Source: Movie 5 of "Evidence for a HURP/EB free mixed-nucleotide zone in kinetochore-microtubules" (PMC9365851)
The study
The authors use live imaging, purified proteins and modelling to ask what determines where HURP, a microtubule-associated protein, binds along kinetochore fibres (K-fibres, the microtubule bundles attached to kinetochores) as chromosomes oscillate in metaphase human cells.

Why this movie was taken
To test a possible role of the tubulin tyrosination/detyrosination cycle. hTERT-RPE1 cells carry endogenously tagged EGFP-HURP (green) and HaloTag-CENP-A, a kinetochore marker (magenta). Both cells are held in metaphase with 10 µM MG132. Left panel: DMSO control. Right panel: 20 µM Parthenolide (PTL, 90 min in total), an inhibitor of tubulin detyrosination. Spinning-disk images, projections of 5 planes 0.5 µm apart, every 5 s for 3 min; a clock is printed at lower left. Scale bars 5 µm. The white boxes in the first frame probably mark the sister K-fibre pairs used for kymographs in the paper; this is not stated for the movie.

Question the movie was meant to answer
Does inhibiting tubulin detyrosination change where EGFP-HURP lies along K-fibres relative to the kinetochores over time?

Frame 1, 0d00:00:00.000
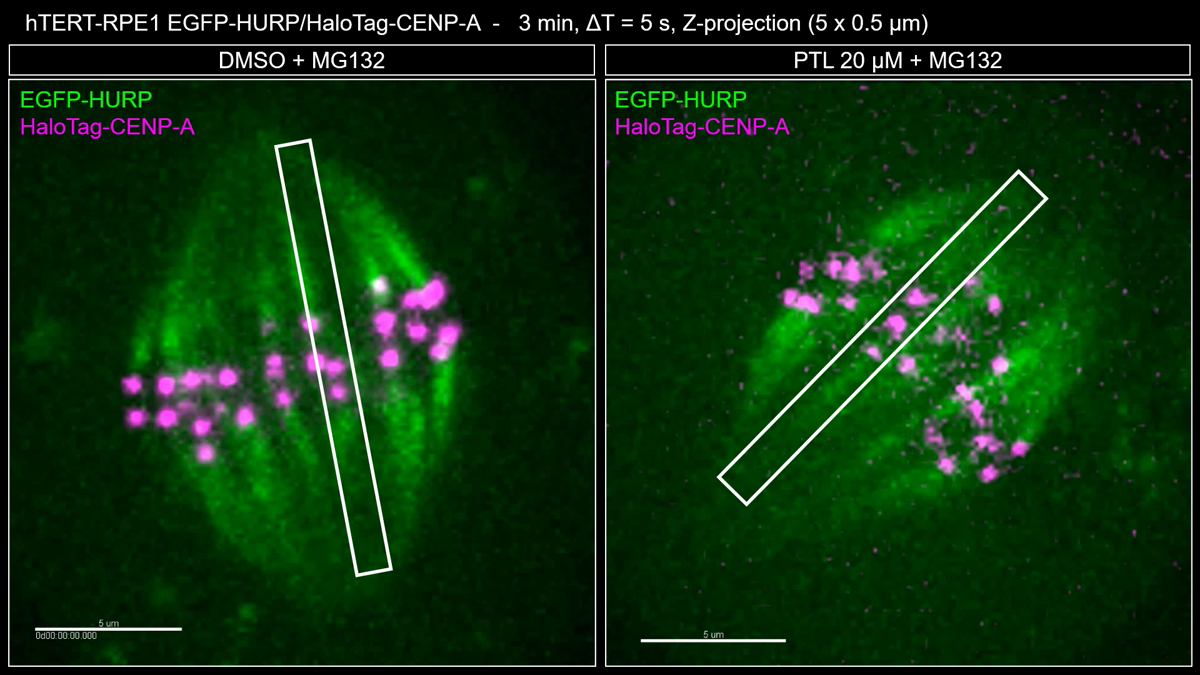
Each metaphase spindle here holds sister kinetochores between two opposing K-fibres, whose microtubules grow and shrink at their kinetochore-attached plus ends. As a sister pair oscillates, one K-fibre shortens while its partner lengthens. In other work, HURP stabilises K-fibres and, under Ran-GTP control, concentrates on the parts nearest the chromosomes. Its binding site could be set by tubulin's nucleotide state or by modifications such as removal of the C-terminal tyrosine, which accumulates on long-lived K-fibre microtubules. Parthenolide tests the second possibility, while MG132 blocks securin and cyclin B degradation, so neither cell should enter anaphase.

Both cells are in metaphase: CENP-A pairs straddle the spindle equator, and HURP lies on fibres on both sides, strongest in their chromosome-facing parts and fading toward the poles. In the control, HURP already differs between fibres: some stripes stop short of their kinetochore, while a few at the plate's edge reach or overlap CENP-A. Those differences may reflect growing versus shrinking fibres, but one time point cannot give direction, and projection could create overlap. The parthenolide cell keeps the same basic HURP pattern, though its noisier CENP-A signal makes spacing harder to judge. Detyrosination itself is not visible here.

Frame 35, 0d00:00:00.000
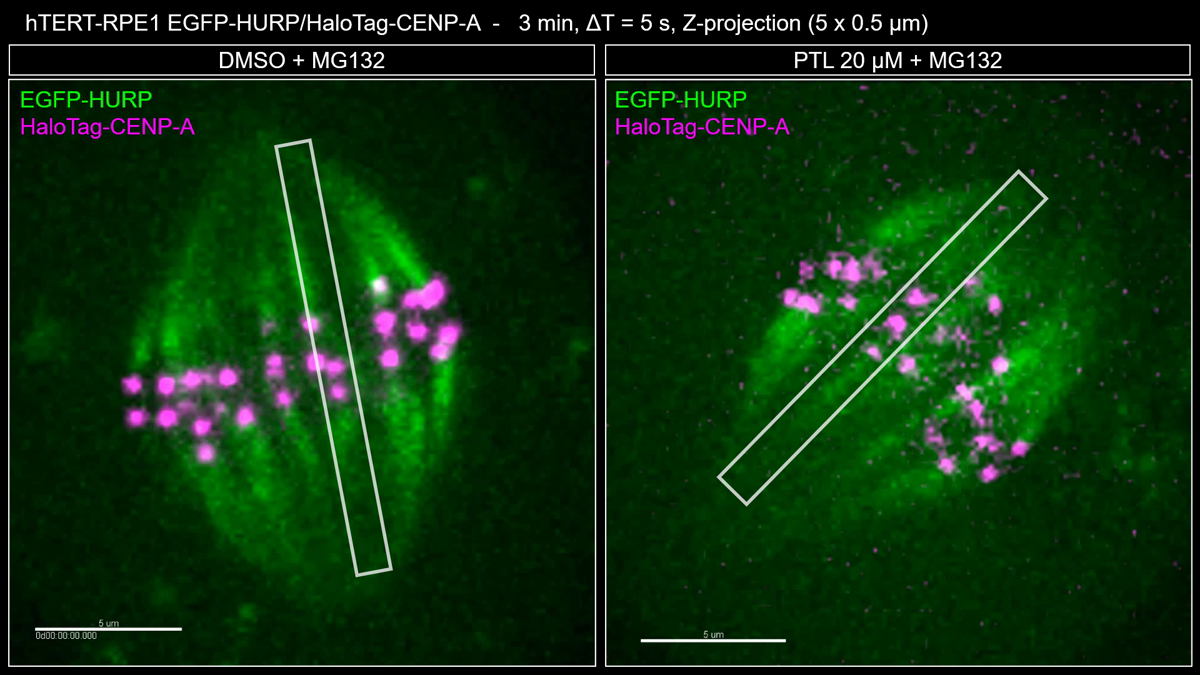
Neither spindle has moved on: the clock still reads zero, and every CENP-A spot and HURP stripe is where it was, because the opening time point is being held while the outlines begin to fade. This stillness therefore says nothing about K-fibre dynamics. It does not mean that kinetochores have paused or that parthenolide has stopped their oscillation, and it cannot yet show which fibre of any sister pair is growing.

What it does give is a fixed starting position for the outlined fibres, which run nearly pole to pole through kinetochores near the middle of each plate. If HURP's site depends on microtubule growth and shrinkage, the gap between HURP and CENP-A should change as a pair reverses direction. If detyrosination sets that site, the relationship should differ in the parthenolide cell. Both tests need kinetochore movement.

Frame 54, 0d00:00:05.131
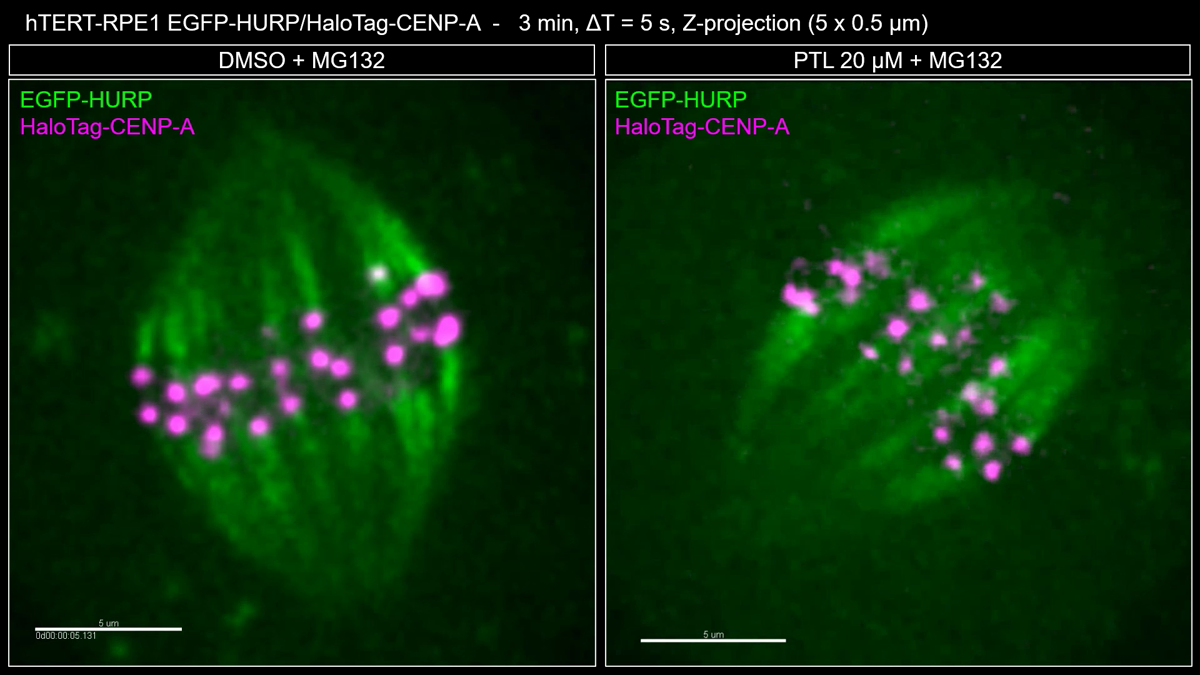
The control spindle has shifted its kinetochores mainly across its long axis, so this first step is not clearly an oscillation. CENP-A spots in one half of the plate move inward together by about 0.4 µm, while those in the other half move less. A shared shift like this probably comes from slight spindle deformation, rotation or cell drift; growing and shrinking K-fibres would instead move sister pairs poleward, each pair on its own schedule. One central pair lies slightly farther apart, which could be centromere stretch or tilt.

HURP travels with its fibres. The stripe leading to a kinetochore in the middle of the plate still ends just short of it, so neither gap nor intensity has clearly switched in five seconds.

In the parthenolide cell, most kinetochores barely move, and HURP keeps its chromosome-side enrichment. The scattered CENP-A specks largely vanish in this smoother image, so they were probably noise. Whether parthenolide alters HURP's response to direction remains untested until a pair reverses.

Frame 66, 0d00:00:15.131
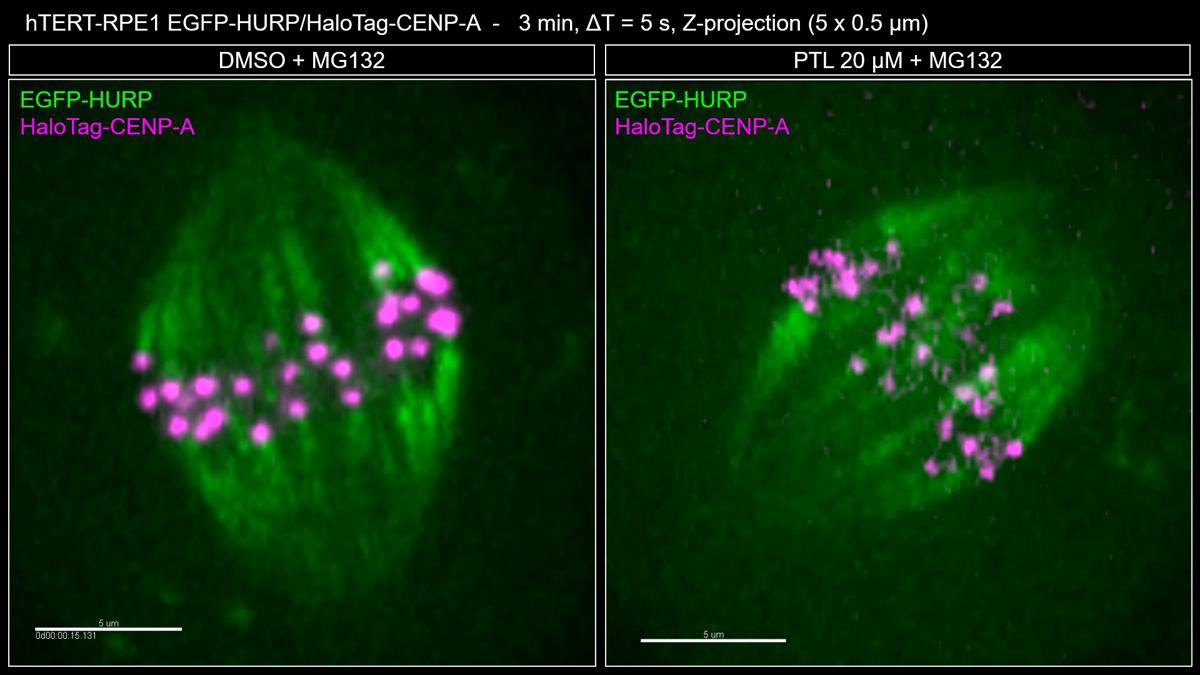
Individual sister pairs in the control now move separately, the first hint of directional K-fibre behaviour beyond whole-spindle drift. At one edge of the plate, both CENP-A spots of an apparent sister pair shift about 0.5 µm toward the same pole, keeping their spacing, while neighbours move much less. That suggests the leading K-fibre shortened and its partner lengthened, although nearly all the movement occurs in the first five seconds and then stops, so tilt or local deformation could contribute. Near the opposite edge, one kinetochore moves toward the other pole while its probable sister barely follows, which could stretch the centromere between them.

At the first pair, the leading kinetochore moves up into the place where HURP had ended, staying close to the stripe. This fits HURP staying on the lattice as the fibre shortens, but one step cannot establish it.

In the parthenolide cell, HURP remains enriched near chromosomes. CENP-A looks fragmented and specks return, so noise still prevents a fair comparison of gaps.

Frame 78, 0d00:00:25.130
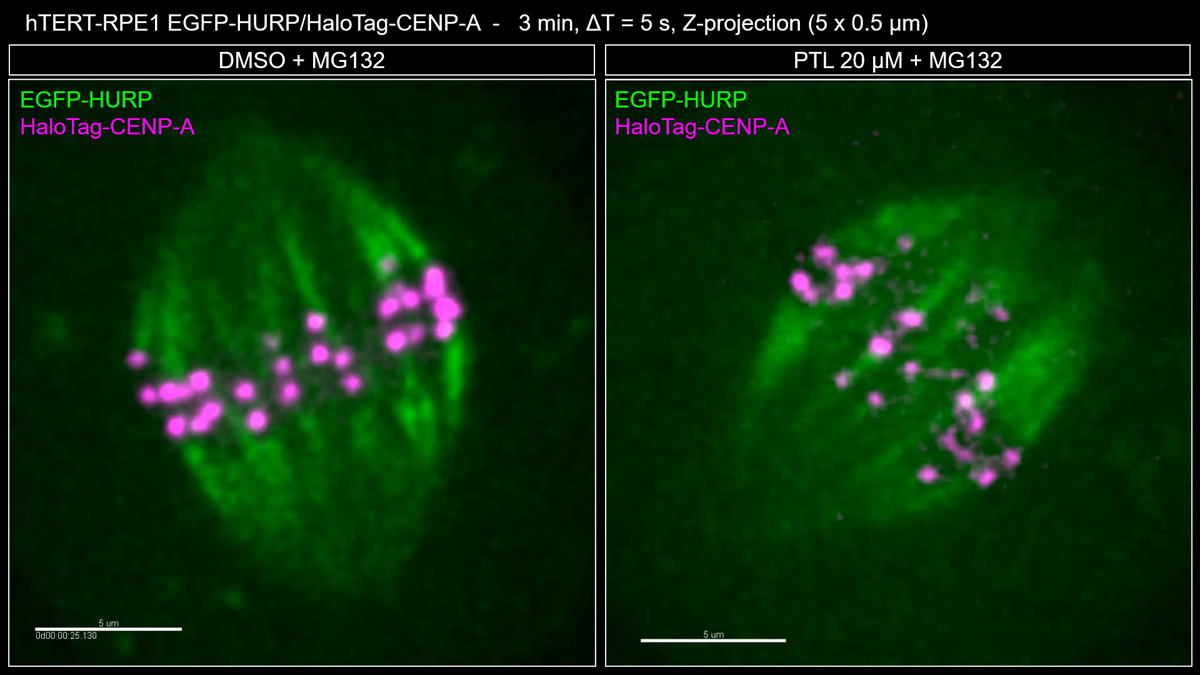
Several sister pairs in the control's plate are relaxing, with changes that differ from pair to pair. In one, the two CENP-A spots approach each other progressively, cutting their spacing from about 1.7 to 1.1 µm, mainly because one kinetochore moves inward by about 0.4 µm. In a neighbouring pair, the corresponding sister moves first and then both shift toward the same pole, with spacing falling from about 1.3 to 0.95 µm. A stretched centromere probably recoils as the K-fibre behind the inward-moving sister stops shortening and begins to lengthen, although tilt could shorten the projected distance.

HURP stays back on the fibres behind these sisters, and a dim gap opens. On three neighbouring fibres facing the same pole, the bright end of HURP began within about 0.5 µm of CENP-A and now lies about 0.7-1.0 µm behind it. This is the first visible sign that newly grown tubulin next to the kinetochore is poor in HURP, though the stripes are diffuse and pairing is by position.

The parthenolide cell keeps its chromosome-side HURP. Its CENP-A spots now look more compact with fewer specks, but pairs still cannot be followed reliably.

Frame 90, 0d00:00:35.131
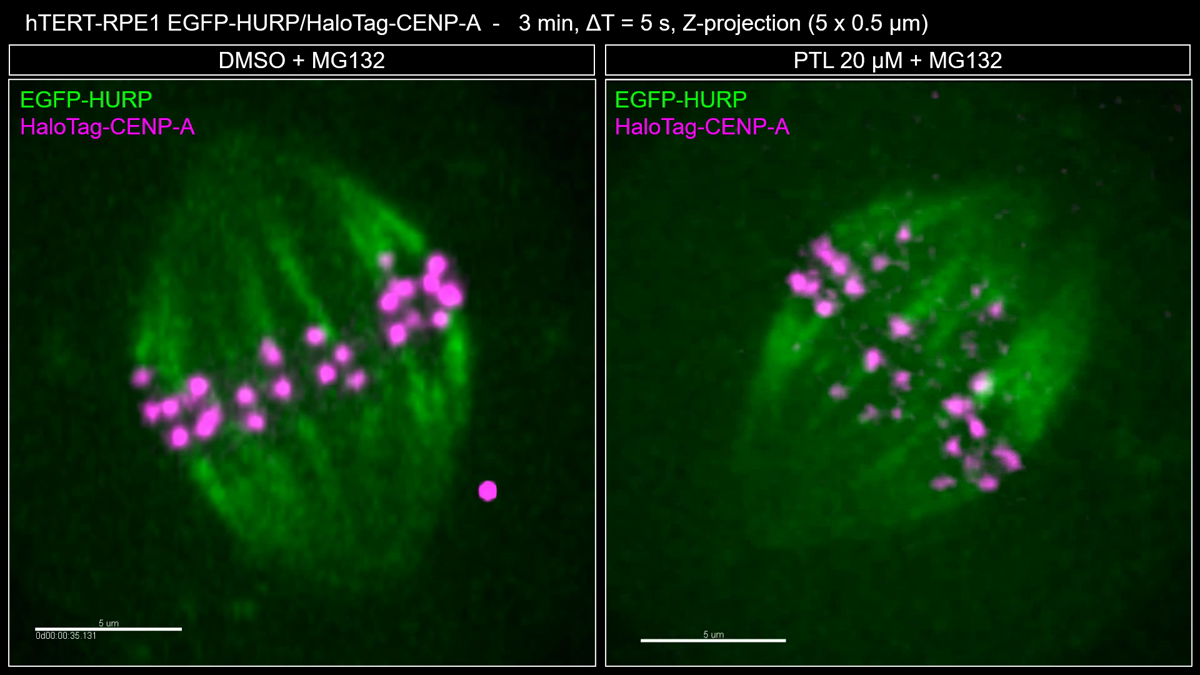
A central control pair that had just relaxed now moves as a unit toward one pole. The leading CENP-A spot travels about 0.8 µm and the trailing one about 0.5 µm, re-stretching their spacing from about 1.1 to 1.4 µm. This is probably the leading K-fibre shortening and pulling while its partner lengthens. The motion spans both five-second steps, and the neighbouring pair drifts slightly the other way. The plate also rotates, with its two edges moving in opposite directions, which may add to the displacement.

Behind this pair's trailing kinetochore, the HURP stripe shows no clear widening of its gap. The gaps that opened earlier on the opposite side of the plate do keep growing: behind two neighbouring kinetochores, the bright end of HURP now lies about 1.2 µm away. Those kinetochores hardly move in this interval, so HURP's edge itself recedes slightly poleward, as flux would carry it while the tip grows, though blur could exaggerate this. The isolated spot outside the control spindle appears too abruptly to be a chromosome.

In the parthenolide cell, a central pair can now be tentatively followed. Both spots shift about 0.5 µm toward one pole with little change in spacing, and neighbours shift similarly, so plate bending could contribute. HURP remains enriched near chromosomes, although its stripe on that fibre is too diffuse to measure.

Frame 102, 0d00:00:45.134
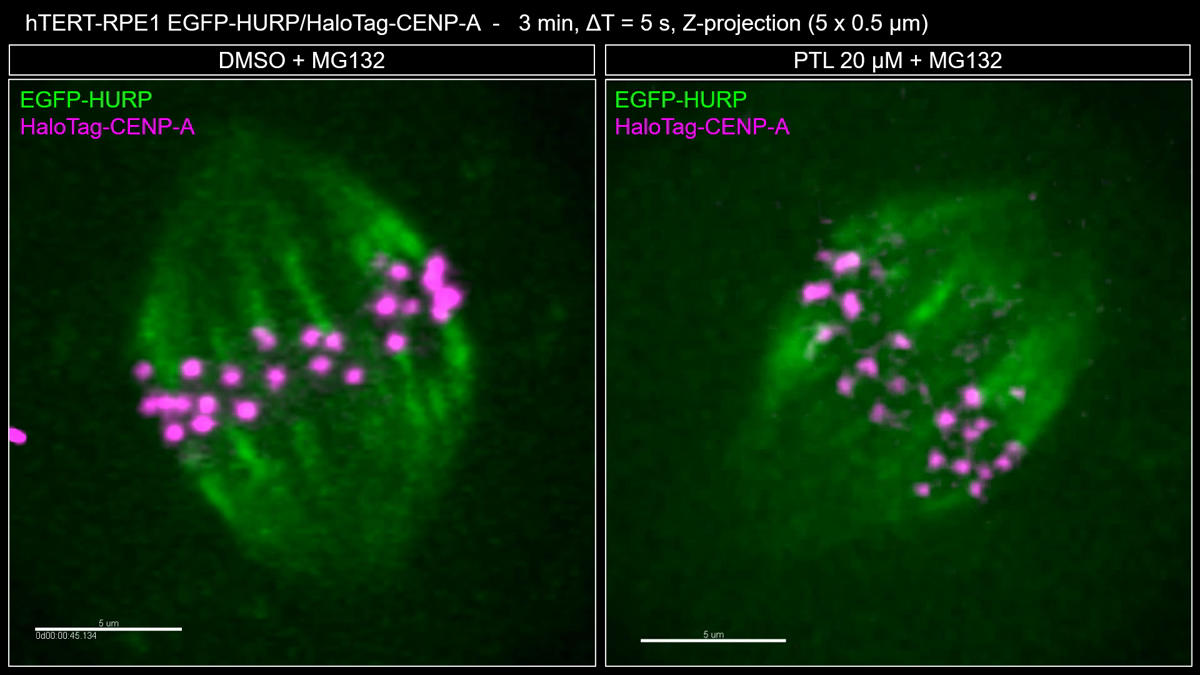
Sister pairs near the centre of the control plate are now in different phases of oscillation. The pair that had apparently just stretched relaxes over both five-second steps, from about 1.4 to 1.0 µm, because one sister nearly holds still while the other closes in. The pairs beside it do the opposite: their leading kinetochores move 0.55-0.8 µm toward one pole and their sisters lag, stretching each pair from about 1.0 to 1.3-1.4 µm. The plate also rotates a little, but it cannot explain these spacing changes, so shortening leading K-fibres are probably pulling.

HURP now differs between growing and shrinking fibres. One leading kinetochore moves up to the end of a sharp HURP stripe that had stopped about 0.6 µm short of it, as expected if a shrinking fibre loses its HURP-poor tip. Behind two trailing kinetochores, sharpened HURP stripes stay back, and the dim gap widens from about 1.2 to 1.7 µm, as expected if growth adds HURP-poor lattice. Crowded neighbours leave individual matches uncertain.

In the parthenolide cell, one central HURP stripe sharpens and ends short of the nearest CENP-A spot, so a gap can exist under the drug. Much of the plate shifts together, however, so fibre growth there remains unproven.

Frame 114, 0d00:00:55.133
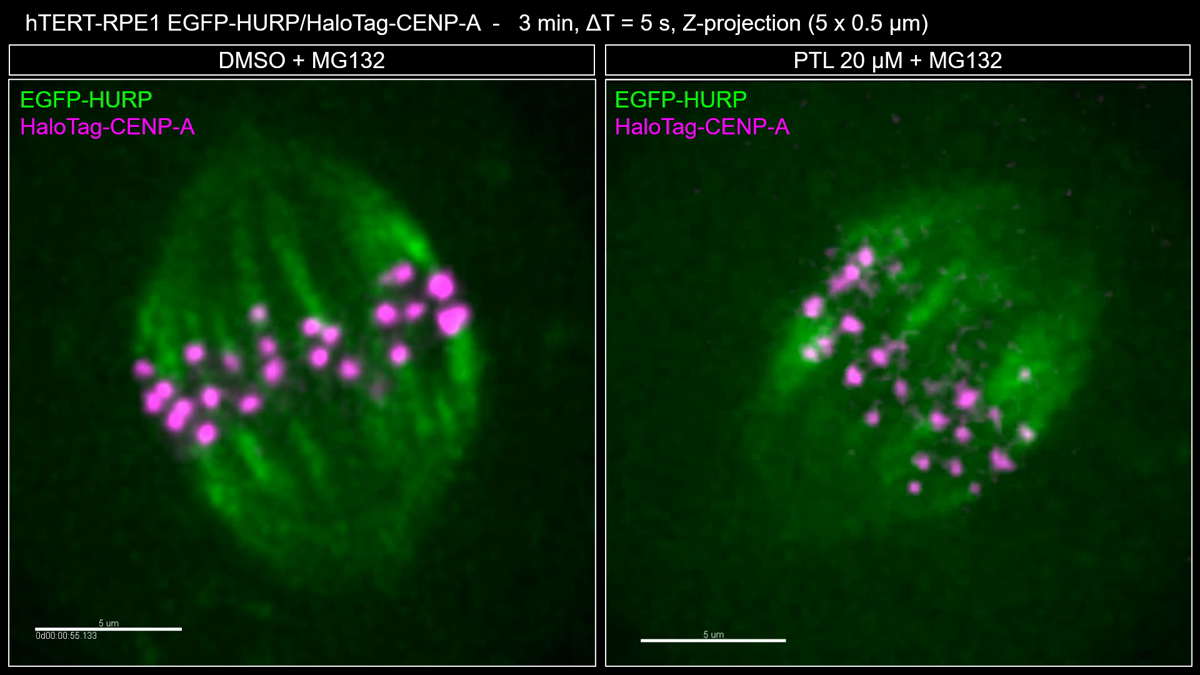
Several K-fibres in one half of the control plate are probably shortening and pulling their sister pairs apart. Two neighbouring pairs stretch progressively over both five-second steps, from about 1.2-1.3 to 1.55 µm: each leading CENP-A spot advances about 0.5 µm poleward while its presumed sister follows by only about 0.2 µm. The plate's other edge moves the opposite way, so rotation contributes, but rotation alone would not stretch pairs.

Near the middle, an elongated CENP-A signal resolves into two spots as one moves about 0.8 µm poleward into the HURP stripe ahead, overlapping it. A shrinking fibre that keeps its lattice-bound HURP would give this overlap, though sister identity and depth are uncertain. Behind one trailing kinetochore, a sharp HURP stripe still stops short, and the gap hardly widens.

In the parthenolide cell, HURP keeps its chromosome-side enrichment, and some flank kinetochores overlap it. The central stripe still ends short of CENP-A, but its nearest spot fades, so that gap cannot be tracked.

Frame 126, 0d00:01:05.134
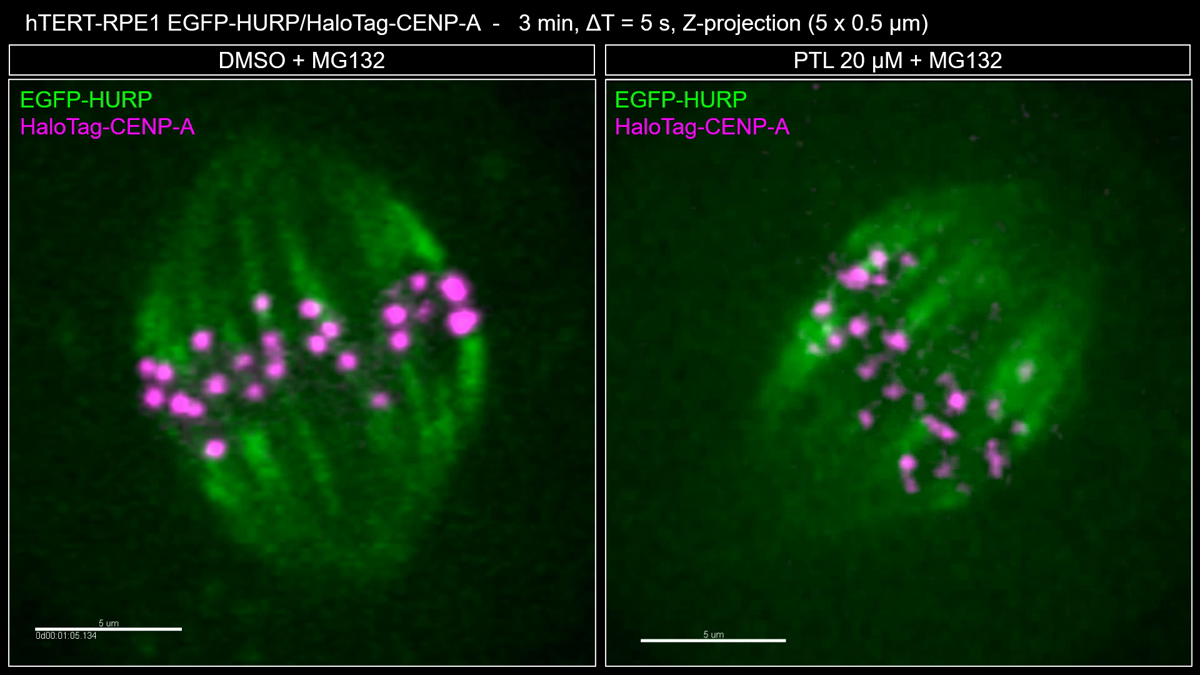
Neighbouring sister pairs in the control are in different phases. One stretched pair travels about 0.4 µm toward one pole at a nearly constant spacing of 1.6 µm, so its leading K-fibre is probably shortening while its partner grows. The next pair relaxes over both steps, from about 1.5 to 1.1 µm, as one sister closes in on a partner that barely moves toward either pole. One CENP-A spot beside them moves 0.5 µm the other way, so rotation alone cannot explain these motions.

Near mid-plate, a leading kinetochore advances 0.6 µm and overlaps HURP near the end of the stripe ahead, as expected if HURP stays on the lattice while the tip shrinks. Stripes behind trailing sisters still stop short.

The parthenolide cell now gives its best evidence. One central CENP-A spot moves steadily about 0.8 µm, more than its neighbours, toward the HURP stripe aligned with it. The stripe hardly moves, so the gap roughly halves, from 1.5 to 0.7 µm. HURP probably behaves here as in the control, though noise leaves the sister and fibre assignment tentative.

